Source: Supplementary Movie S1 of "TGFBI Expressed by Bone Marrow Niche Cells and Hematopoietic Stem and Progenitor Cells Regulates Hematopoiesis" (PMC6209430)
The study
The authors raise or lower TGFBI, a secreted extracellular matrix protein, in human hematopoietic stem and progenitor cells (HSPCs) or in bone marrow mesenchymal stromal cells (MSCs), and test HSPC maintenance, differentiation and migration.

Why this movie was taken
It belongs to the co-culture experiments in which only the MSCs are altered. HSPCs (cord blood unless otherwise specified) were imaged after 1 week on a layer of primary human MSCs. Three panels, left to right: MSCs with scrambled control shRNA (SH-SCR), and with either of two TGFBI shRNAs (SH2, SH3). Transmitted-light widefield imaging, described as differential interference contrast; greyscale, no fluorescent marker. Recorded for 2 h, one image every 90 s. Clock at top left (h:m:s); scale bar 100 µm. The first and last usable frames both read 00:00:00 and appear to show the same scene; the last carries red arrows, whose meaning is not stated, so the file may not run once straight through in time.

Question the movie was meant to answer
Where are the HSPCs relative to the stromal layer, how do they move, and does this differ between the three panels?

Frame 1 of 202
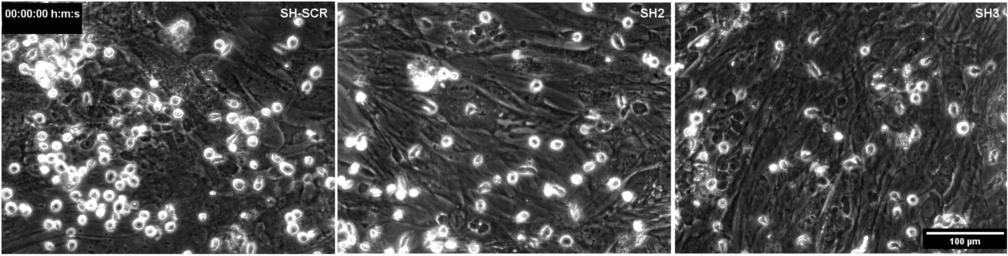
This co-culture is a reduced bone marrow niche: human MSCs form a spread, adherent layer and supply matrix, adhesion ligands and cues such as CXCL12, while HSPCs and the progeny they have made over a week live on or within it. In such cultures, loosely attached cells round up on the stroma, and others migrate beneath it, where they flatten into "cobblestone" groups associated with more primitive progenitors [PMC8278708]. TGFBI, secreted by MSCs, binds collagen and integrins [PMC4435624] and supports adhesion and crawling of other leukocytes [eosinophils, PMC6062114], so it could provide grip or limit spreading. Because only the MSCs carry the shRNA, any difference should originate in the stroma.

All three stromal layers are largely continuous, with elongated, locally aligned MSCs, so neither knockdown has grossly stripped the layer. Most hematopoietic cells are round and strongly refractile, as expected above the stroma; several are elongated, suggesting polarised, migrating cells. Others are dark, thin-rimmed and flattened, and probably lie under MSCs. These make up a larger share on the knockdown stromas: by eye about 15 of 71 cells on SH2 and 14 of 62 on SH3, against about 10 of 94 in control. Knockdown may therefore favour entry into or retention in the layer, but one field per condition, and crowding that could hide dark control cells, make this tentative. The control field also holds more round cells, which uneven seeding could explain. Motility cannot be judged from a single frame.

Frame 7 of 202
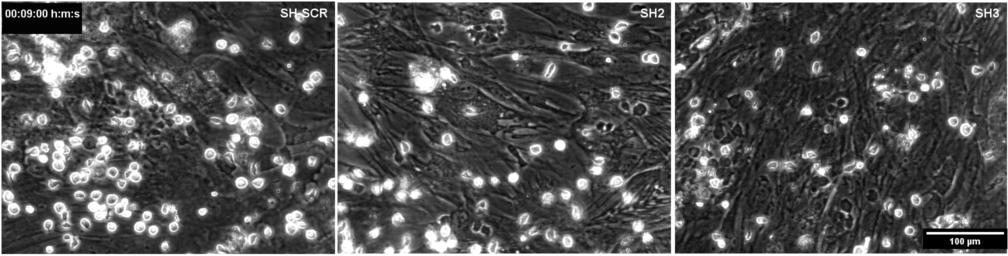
The hematopoietic cells are actively motile on a stroma that barely moves: over 9 minutes the MSC outlines stay in register while round cells shift, change neighbours and deform. In the control crowd, contacts are remade within one or two 90 s intervals, and some cells alternate between round and drawn-out shapes. This supports the earlier reading of elongated cells as polarised, but shows that the shape can be brief. Such cycles probably reflect actomyosin-driven protrusion and contraction with weak, rapidly renewed adhesion.

Motility is uneven. One isolated round cell stays almost in place, whereas a low-contrast cell beside the crowd appears to slide about 30 µm in the first 3 minutes, then slows. A dark, thin-rimmed cell remains nearby, consistent with a position under the MSCs, though contrast alone cannot prove depth.

Cells also reshape and move on SH2 and SH3 stroma, so stromal TGFBI knockdown does not abolish motility; this interval does not establish a difference in speed.

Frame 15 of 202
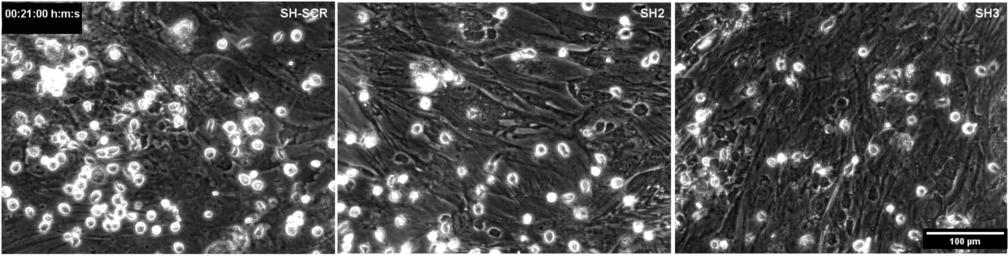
The stroma continues to act as a nearly fixed scaffold while hematopoietic cells probe, rearrange and sometimes stay put. In the control field, one cell below the bright aggregate repeatedly stretches, curves and re-rounds yet ends within about a body diameter of its start. Its protrusions apparently do not win enough sustained traction to carry it away. Another cell moves about 18 µm in 6 minutes, roughly 3 µm/min, and comes to rest against a neighbour. Beside the dark, thin-rimmed cell, loosely strung cells draw into a clump.

A round pair in the same crowd appears to stay in contact for all 12 minutes, so the earlier picture of weak, quickly renewed adhesion applies to only some cells. Attachment to each other or to shared stroma could hold them.

Dark, flattened cells persist in SH2 and SH3, but they are not all stationary. On SH3, one stretches and slides 10-20 µm out of a dark group between 00:18 and 00:21 and stays dark, so it probably crawls beneath or between MSCs. Refractile cells also keep moving on both knockdown stromas, without a clear difference from control.

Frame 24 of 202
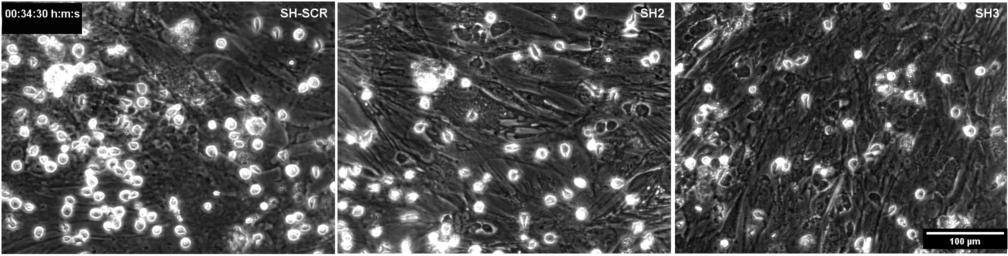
A hematopoietic cell in the dark, presumably sub-stromal population briefly changes level. On SH2, one end of a dark, flattened cell swells into a refractile cap at 00:27:00, while the rest stays dark. The cap persists at 00:28:30, fades at 00:30:00 and is gone by 00:31:30, leaving the cell wholly dark again. Neighbouring dark cells keep their contrast, which argues against a focus change. The cell probably pushed part of its body up through a gap between MSCs and then withdrew, although a second, overlapping cell cannot be excluded. The lateral dark cells nearly keep their positions, while one member of the upper group spreads broadly.

In the control crowd, contacts can outlast the shape changes of the cells forming them. A group of three stays joined for about 12 minutes while its members reshape, one easing apart only at the end, and an elongated pair rounds up without separating. Homotypic adhesion, shared anchorage to an MSC or, for the pair, recent division could each explain this. Nearby, a strand of cells loosens and one member drifts about 12 µm (roughly 1 µm/min) to settle against a round cell, so weak traction or crowding, rather than protrusion, may limit its travel. A dark profile also lies open beside a refractile control cell and fades by about 00:25:30, possibly another change of level.

On SH3, some round cells stay put while others shift, as in control.

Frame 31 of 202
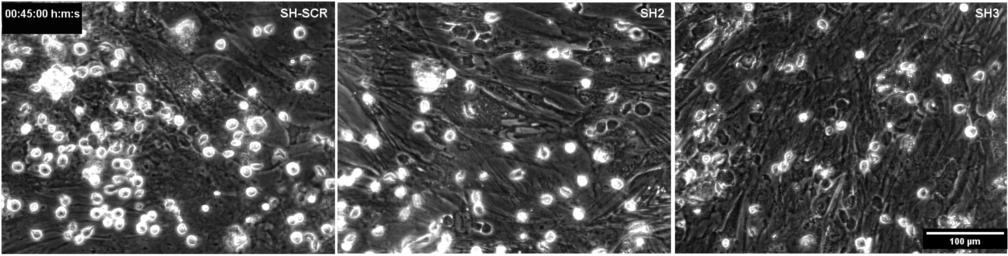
The hematopoietic cells keep trading partners, so contact durability varies even within one cluster. In the control crowd, a cell wedged between two neighbours slips out by about 10 µm and the two then meet side by side, while the lower end of the chain stays put. Close by, a small cell and its larger companion remain joined for several minutes, then part, leaving a clear gap, and an elongated cell meets the larger one on its other side. This limits the earlier evidence for lasting contacts: some are probably weak adhesions that cell-generated force can break.

A dark, thin-rimmed cell beside this traffic hardly moves, again consistent with confinement beneath MSCs. Confinement need not mean inactivity, however: one dark, flattened SH2 group changes outline without dispersing, while other dark pairs stay fixed.

On SH2, a refractile cell also appears to travel roughly 20 µm (about 2 µm/min) to a neighbour, and SH3 cells regroup, so stromal knockdown still permits both movement and contact formation.

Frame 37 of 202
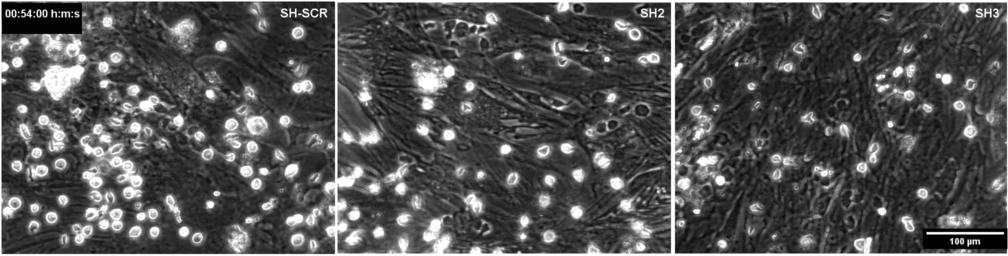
Hematopoietic cells can switch from staying attached to a neighbour to migrating alone within minutes. Near the bright control aggregate, a small cell keeps close to a larger round partner for about 3 minutes, then leaves and covers roughly 30 µm over the next 6 minutes. That is about 5 µm/min overall and nearer 7-8 µm/min at its fastest, while the partner stays put. The migrating cell reshapes, then slows beside a fine process that was there before it arrived. That process is probably stromal and may offer traction or a stopping point. So net travel can be faster than in the reshaping but stationary cells seen earlier; adhesion geometry, cell state or lineage could explain the difference.

A cell leaves its neighbour at the aggregate's edge, whereas a triangular cell beside a dark, thin-rimmed one stays, perhaps wedged or firmly anchored.

The upper dark SH2 group spreads into a longer row, supporting slow rearrangement within confinement. SH3 is softer in focus, so its dimmer cells do not show loss or descent beneath MSCs.

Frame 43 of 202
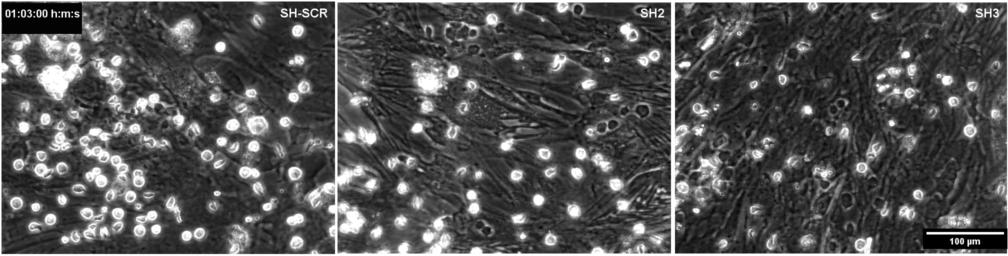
A hematopoietic cell apparently passes between the two positions in the culture. On SH2, a dark, irregular cell at a stromal edge at 01:00:00 lies beside a refractile oval at 01:01:30, and by 01:03:00 only a bright, refractile profile remains there. Neighbouring dark cells stay dark, so a focus change is unlikely. The cell probably squeezed out through a gap between MSCs, although a refractile cell covering a dark one could look similar.

The upper dark SH2 group draws back from a row into a more compact cluster, but incompletely: one dark cell now lies apart and another separates from the end of the row. Cells beneath MSCs can therefore leave a group as well as reshape within it.

In the control crowd, a small crescent-shaped cell travels nearly halfway around a round cell that hardly moves, covering about 30 µm in 9 minutes with a pause midway. It may use the neighbour's surface for guidance or traction, though it could instead grip the MSC below. Contact can thus persist while the adhesion site keeps shifting. Nearby, an elongated cell inserts into a gap in a row and rounds up, leaving a continuous chain, probably through active deformation followed by new adhesion.

SH3 refractile cells still reshape and shift. The stroma in all panels stays almost fixed, with no clear knockdown effect on motility.

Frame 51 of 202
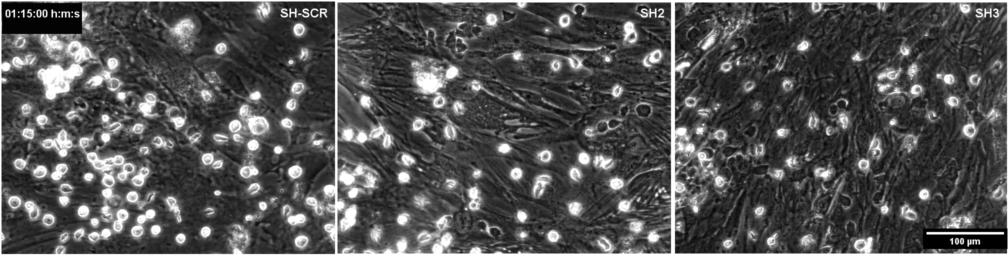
A hematopoietic cell appears to move down into the SH2 layer, up and down again. The refractile profile at the stromal edge gives way to a dark, irregular one at 01:06-01:09, becomes refractile at 01:10:30-01:13:30, and is dark and drawn out by 01:15:00. Each switch takes about 90 s to 3 minutes while neighbouring dark cells keep their contrast. Repeated squeezing through the same gap fits best, though overlapping cells remain possible. So the two positions are probably exchangeable, not fixed compartments.

The upper SH2 group also exchanges members: one detached dark cell rejoins it by about 01:12, while another elongates and moves roughly 18 µm farther away, still dark. This is migration within confinement, not only reshaping. The lateral row largely holds.

In the control crowd, the small crescent-shaped cell lets go of its round neighbour, crosses about 12 µm and settles against the next one, while both partners hardly move. Its grip is reversible, and it probably gets traction from the stroma while crossing. Nearby, a loose trio separates and regroups while a fourth cell closes about 18 µm; contact-mediated capture or local chemoattraction could explain this. At the aggregate's edge, a row breaks and two members form a compact pair that persists for about 6 minutes. A dark, thin-rimmed control cell changes from a streak to a rounded outline without leaving.

SH3 refractile cells keep shifting, with no consistent motility difference from control.

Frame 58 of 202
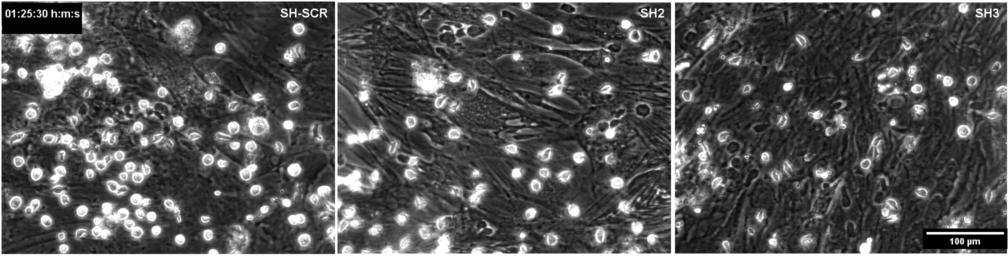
Hematopoietic groups keep their framework while individual members come and go. In the control crowd, a V-shaped chain keeps both end cells almost fixed for 10.5 minutes, while its inner members bend and neighbours crowd in, then draw away. Anchorage of the end cells to the MSCs, with weaker cell-cell contacts between them, would explain this. Below the aggregate, a loose cluster draws out into a row. One elongated cell separates from it by about 10 µm late in the interval, so joining a group remains reversible.

Two nearby cells approach from about 23 to 11 µm apart, touch by 01:21 and stay together, again consistent with contact-mediated capture.

A dark cell near the aggregate opens from a compact, irregular outline into a thin-rimmed oval without leaving, probably flattening in a confined space beneath MSCs.

On SH2, two refractile cells also converge into a pair, while dark cells largely hold position. SH3 cells keep reshaping and shifting, so no motility defect is evident.

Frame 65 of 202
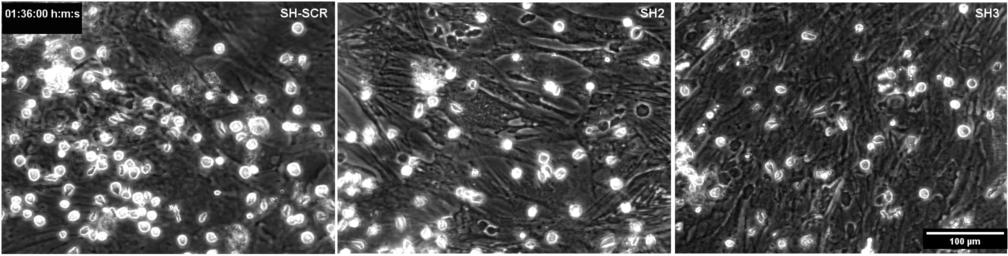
A hematopoietic cell can leave a partner, visit another group and return, so separation need not end an association. In the control crowd, a small cell leaves a larger round neighbour at about 01:27 and inserts among cells roughly 10 µm away within one 90 s interval. It then drifts back, more slowly, to touch the same neighbour by 01:36, while that neighbour hardly moves. Confined, random crawling with weak adhesion could explain the return, as could a local attractive cue.

Nearby, an elongated cell stays joined to one round cell and stretches toward a second, nearly spanning the gap, consistent with pulling between anchored contacts. Another cell rests for several minutes, then elongates and joins the row above it with little net travel, so quiet cells can resume activity.

On both knockdown stromas, dark cells migrate while staying dark. An SH3 cell elongates and moves about 18 µm beside a stromal fibre (nearly 2 µm/min), and the SH2 cell that left the upper group travels about 20 µm farther. They probably crawl between MSCs and the matrix or dish below, perhaps guided by stromal alignment. Other dark SH2 cells largely hold position, while a refractile pair shifts about 10 µm toward a third cell. Refractile SH3 cells also reshape, still without a clear motility difference from control.

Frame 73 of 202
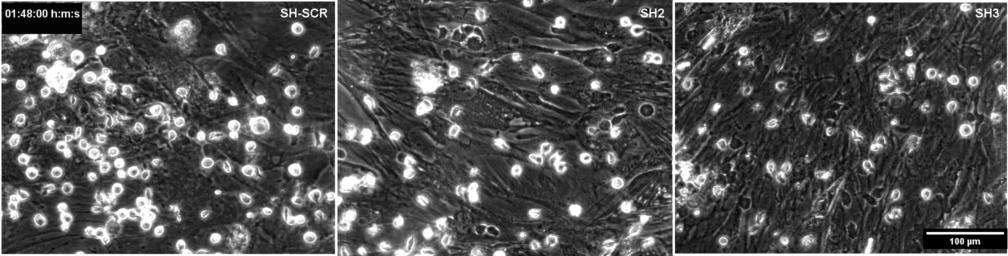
A small hematopoietic cell moves between anchored neighbours in stages: approach, holding, departure. In the control crowd it slides about 10 µm to lodge beneath a round cell, between it and a second one, by 01:40:30. It stays there for at least 3 minutes, then elongates and draws away about 15 µm by 01:48, while both round cells stay nearly in place. A temporary grip followed by renewed traction on the stroma would explain this pattern.

Nearby, an elongated cell lets go of its group, rounds up by 01:42 and then barely travels. Detachment therefore does not always lead to migration; rounding probably reflects loss of spread adhesion. Below, a small cell climbs roughly 10 µm to join two round cells that have drawn together, forming a chain.

On SH2, the upper dark group lengthens into a row, then reshapes into several rounded, thin-rimmed profiles, again suggesting confined activity. A refractile SH2 trio also rearranges while staying together. On SH3, the migrating dark cell covers about 16 µm more along the stromal fibre by 01:42, then becomes compact and stops through 01:48. Cells under the layer thus also alternate between crawling and resting. Refractile SH3 cells keep shifting, still without a clear difference from control.

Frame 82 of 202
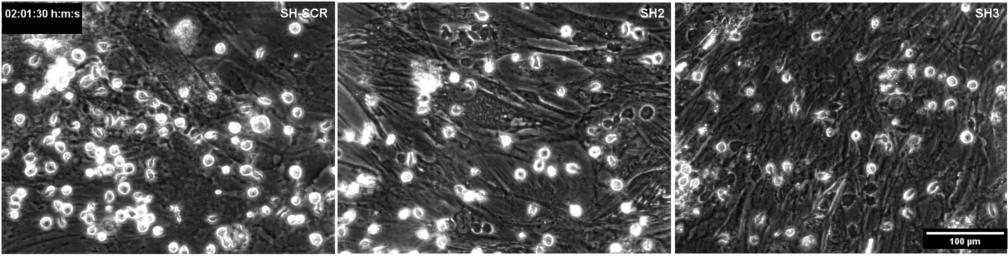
A hematopoietic cell can become a bridge that turns separate neighbours into a lasting row. In the control crowd, one cell leaves a jostling cluster near the large lower group, covers roughly 25 µm in 6 minutes (about 4 µm/min) and lodges between two round cells by 01:54. All three stay joined through 02:01:30 while the cell it left behind keeps reshaping. Movement stops on contact, which favours contact-mediated capture, though a shared foothold on the MSCs could also hold them.

Nearby, a small cell flexes against a larger one for about 9 minutes, then slips just clear by 02:00, whereas two other round cells gradually draw together. The dark, thin-rimmed cell still holds its place.

On SH2, the refractile trio previously staying together rearranges into a pair and a separate cell. The lateral dark cells string out toward the largest one, so confinement permits slow displacement as well as reshaping. SH3 cells also regroup; no knockdown effect on refractile-cell motility is evident by 2 h.

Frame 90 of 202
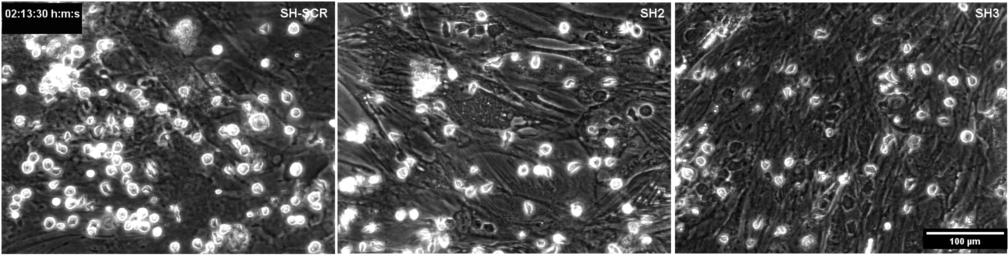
The hematopoietic cells compact around stable members of their groups, leaving weakly linked cells behind. In the control crowd, cells linking an upper cluster to a round cell below it draw upward by about 12 µm by 02:06. They join a tight, reshaping clump, while the abandoned cell hardly moves through 02:13:30. Three round cells alongside also hold their triangular arrangement, so local anchorage to MSCs probably limits how far contraction can rearrange the crowd. Just below, a small cell stays against the triangle and links it by 02:12 to a larger cell that has shifted about 10 µm.

Another cell moves roughly 15 µm from the aggregate's edge, mostly in the first 6 minutes, then rounds up and stays beside the dark, thin-rimmed cell. That dark cell remains in place, consistent with its confinement.

On SH2, a lateral dark cell now appears to reach the largest one, extending the earlier slow displacement. Two SH3 cells appear to meet by 02:09, then separate, so brief contacts also persist there.

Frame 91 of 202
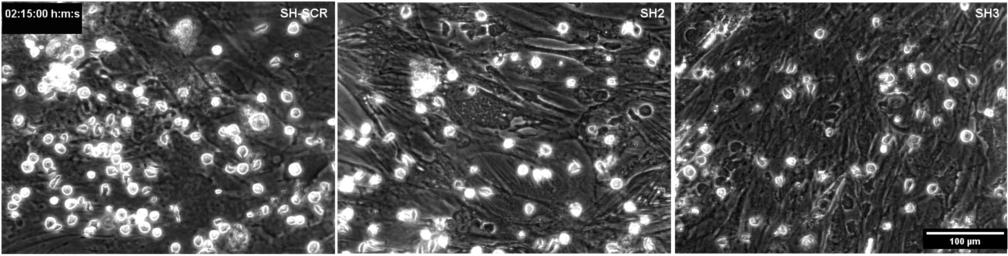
Hematopoietic cells on TGFBI-knockdown stroma remake contacts within a single 90 s interval, as control cells do. On SH2, two round cells close a gap of a few micrometres and touch, one narrowing against the other. Nearby, a compact refractile trio loosens by roughly 3-6 µm per cell, so its members become distinct while staying neighbours. Cortical contraction and weak adhesion probably let cells make and ease contacts this quickly.

Another SH2 cell, beside a thin stromal process, changes from angular to elongated with little net travel, again showing that deformation can outpace migration. Below it, a dark, rounded profile gives way to a thin, curved edge; the cell may have flattened beneath an MSC or extended a process.

In the control field, a small elongated cell peels about 6 µm from a nearly stationary round partner, while a curved cell on the opposite side rounds up. The MSCs hardly move, and one interval gives no evidence of a knockdown effect.

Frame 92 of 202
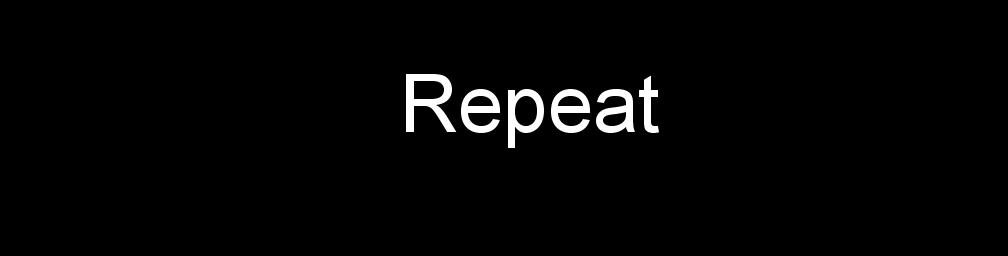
This interval shows nothing new about the co-culture: a "Repeat" title card replaces the cells, so their disappearance is not detachment or death. The observed sequence ends at 02:15:00, and the frames that follow are probably a replay. If so, the same movements seen again would not be independent evidence.

At that last time point, all three stromal layers remained continuous. Refractile hematopoietic cells, probably above the MSCs, coexisted with dark, thin-rimmed cells probably beneath them. Dark cells still formed a larger share on knockdown stroma, by eye about 14 of 74 on SH2 and 12 of 68 on SH3, against about 4 of 89 in control. That direction, present from the start, fits more entry or better retention under TGFBI-depleted MSCs, but not a clear change during these 2 h. Stromal TGFBI knockdown did not abolish motility. The control field still held more round cells, as at the start, so that imbalance cannot be attributed to movement during the recording. Replicate fields with tracked, depth-resolved cells would be needed to confirm the difference.

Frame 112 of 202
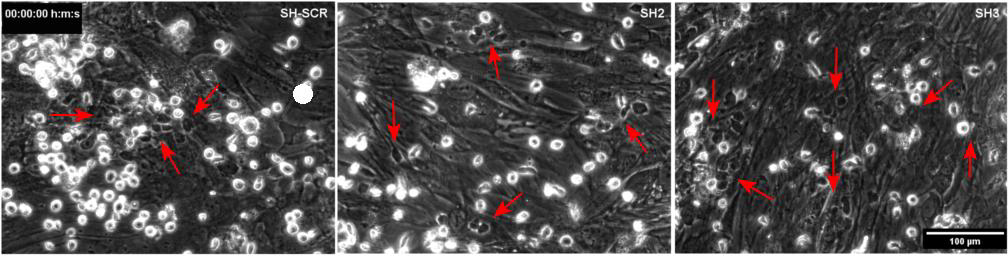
The co-culture has not advanced: the clock is back at 00:00:00 and the opening scene has returned, which supports the earlier inference of a replay. The hematopoietic cells are therefore the same ones before their 2 h of movement, not cells that have gone back to old positions.

Most of the added arrows point at or near dark, thin-rimmed hematopoietic cells in all three panels, including the upper SH2 group that later reshaped and exchanged members. They probably mark cells beneath MSCs, although two in SH3 end close to refractile cells, so their meaning is not certain. Cells squeezed flat under stroma would lose the bright halo of rounded cells above it. If so, these cells had already entered the layer before recording.

Three arrows fall in control, four in SH2 and six in SH3. Hand-picked arrows do not measure entry, but counting all dark profiles points the same way: roughly a tenth of control cells against a fifth to a quarter on either knockdown stroma. Less TGFBI in the stroma may ease entry or hold cells longer once inside; this single scene cannot say which.

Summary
HSPCs and their progeny live on a nearly stationary MSC layer, which serves as scaffold and probably as a source of traction and guidance. From 00:00:00, refractile, round or elongated cells, probably above the stroma, coexist with dark, thin-rimmed, flattened cells, probably beneath MSCs. The refractile cells protrude, round up and swap neighbours within one or two 90 s intervals. Many barely travel, which suggests that traction or crowding limits them. Others crawl in bursts: one control cell covered about 30 µm in 6 minutes between 00:48 and 00:54, and another bridged two neighbours by 01:54. Contacts range from brief to lasting, and anchored cells keep the groups' framework while others come and go. Many dark cells reshape in place, but some migrate: one on SH3 travelled about 35-40 µm along a stromal fibre between 01:24 and 01:42, roughly 2 µm/min. On SH2, a dark cell raised a refractile cap at 00:27-00:30, and another profile switched repeatedly between dark and refractile from 01:00 to 01:15, probably cells crossing the layer. The recorded sequence ends at 02:15:00. The rest is a replay with arrows.

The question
HSPC-derived cells appear to occupy two positions in every panel: refractile cells above the stroma and dark, flattened cells within or beneath it. The dark share was higher on knockdown stroma at each of five times counted by eye: about 4-11% in control, 19-23% on SH2 and 17-24% on SH3. This agrees with the movie's legend, which reports an increased fraction of HSPCs under TGFBI-knockdown stroma. It was present from the start, so it probably arose during the preceding week. Refractile cells move intermittently and remake contacts; dark cells reshape, and some crawl. I saw no consistent difference in refractile-cell movement, but cells were not systematically tracked. Control also holds more refractile cells, so seeding, expansion or hidden dark cells in the crowd could affect the ratio. Contrast does not prove depth, and one field per condition cannot establish the effect.

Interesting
1. The dark share is roughly two to five times higher on TGFBI-knockdown stroma. Less TGFBI could weaken cell or matrix contacts that bar entry, or prolong retention. I am fairly sure of the direction in these fields, not of the mechanism. Confocal depth counts across replicates, with recombinant TGFBI added back, would test it.

2. Some SH2 cells seem to go up and down through the layer within minutes, so the two positions may be in exchange. I am moderately sure, because overlapping cells could mimic this. Confocal imaging of membrane-labelled HSPCs and MSCs would resolve crossings, and their rates in each direction would separate entry from retention.

3. Dark cells crawl along stromal fibres and leave or rejoin groups, perhaps through channels between MSCs and matrix. The movement is fairly certain, the channels speculative. Collagen staining and integrin or CXCR4 blockade, together with live CD34 and lineage labels, would show what guides them and whether they are more primitive.

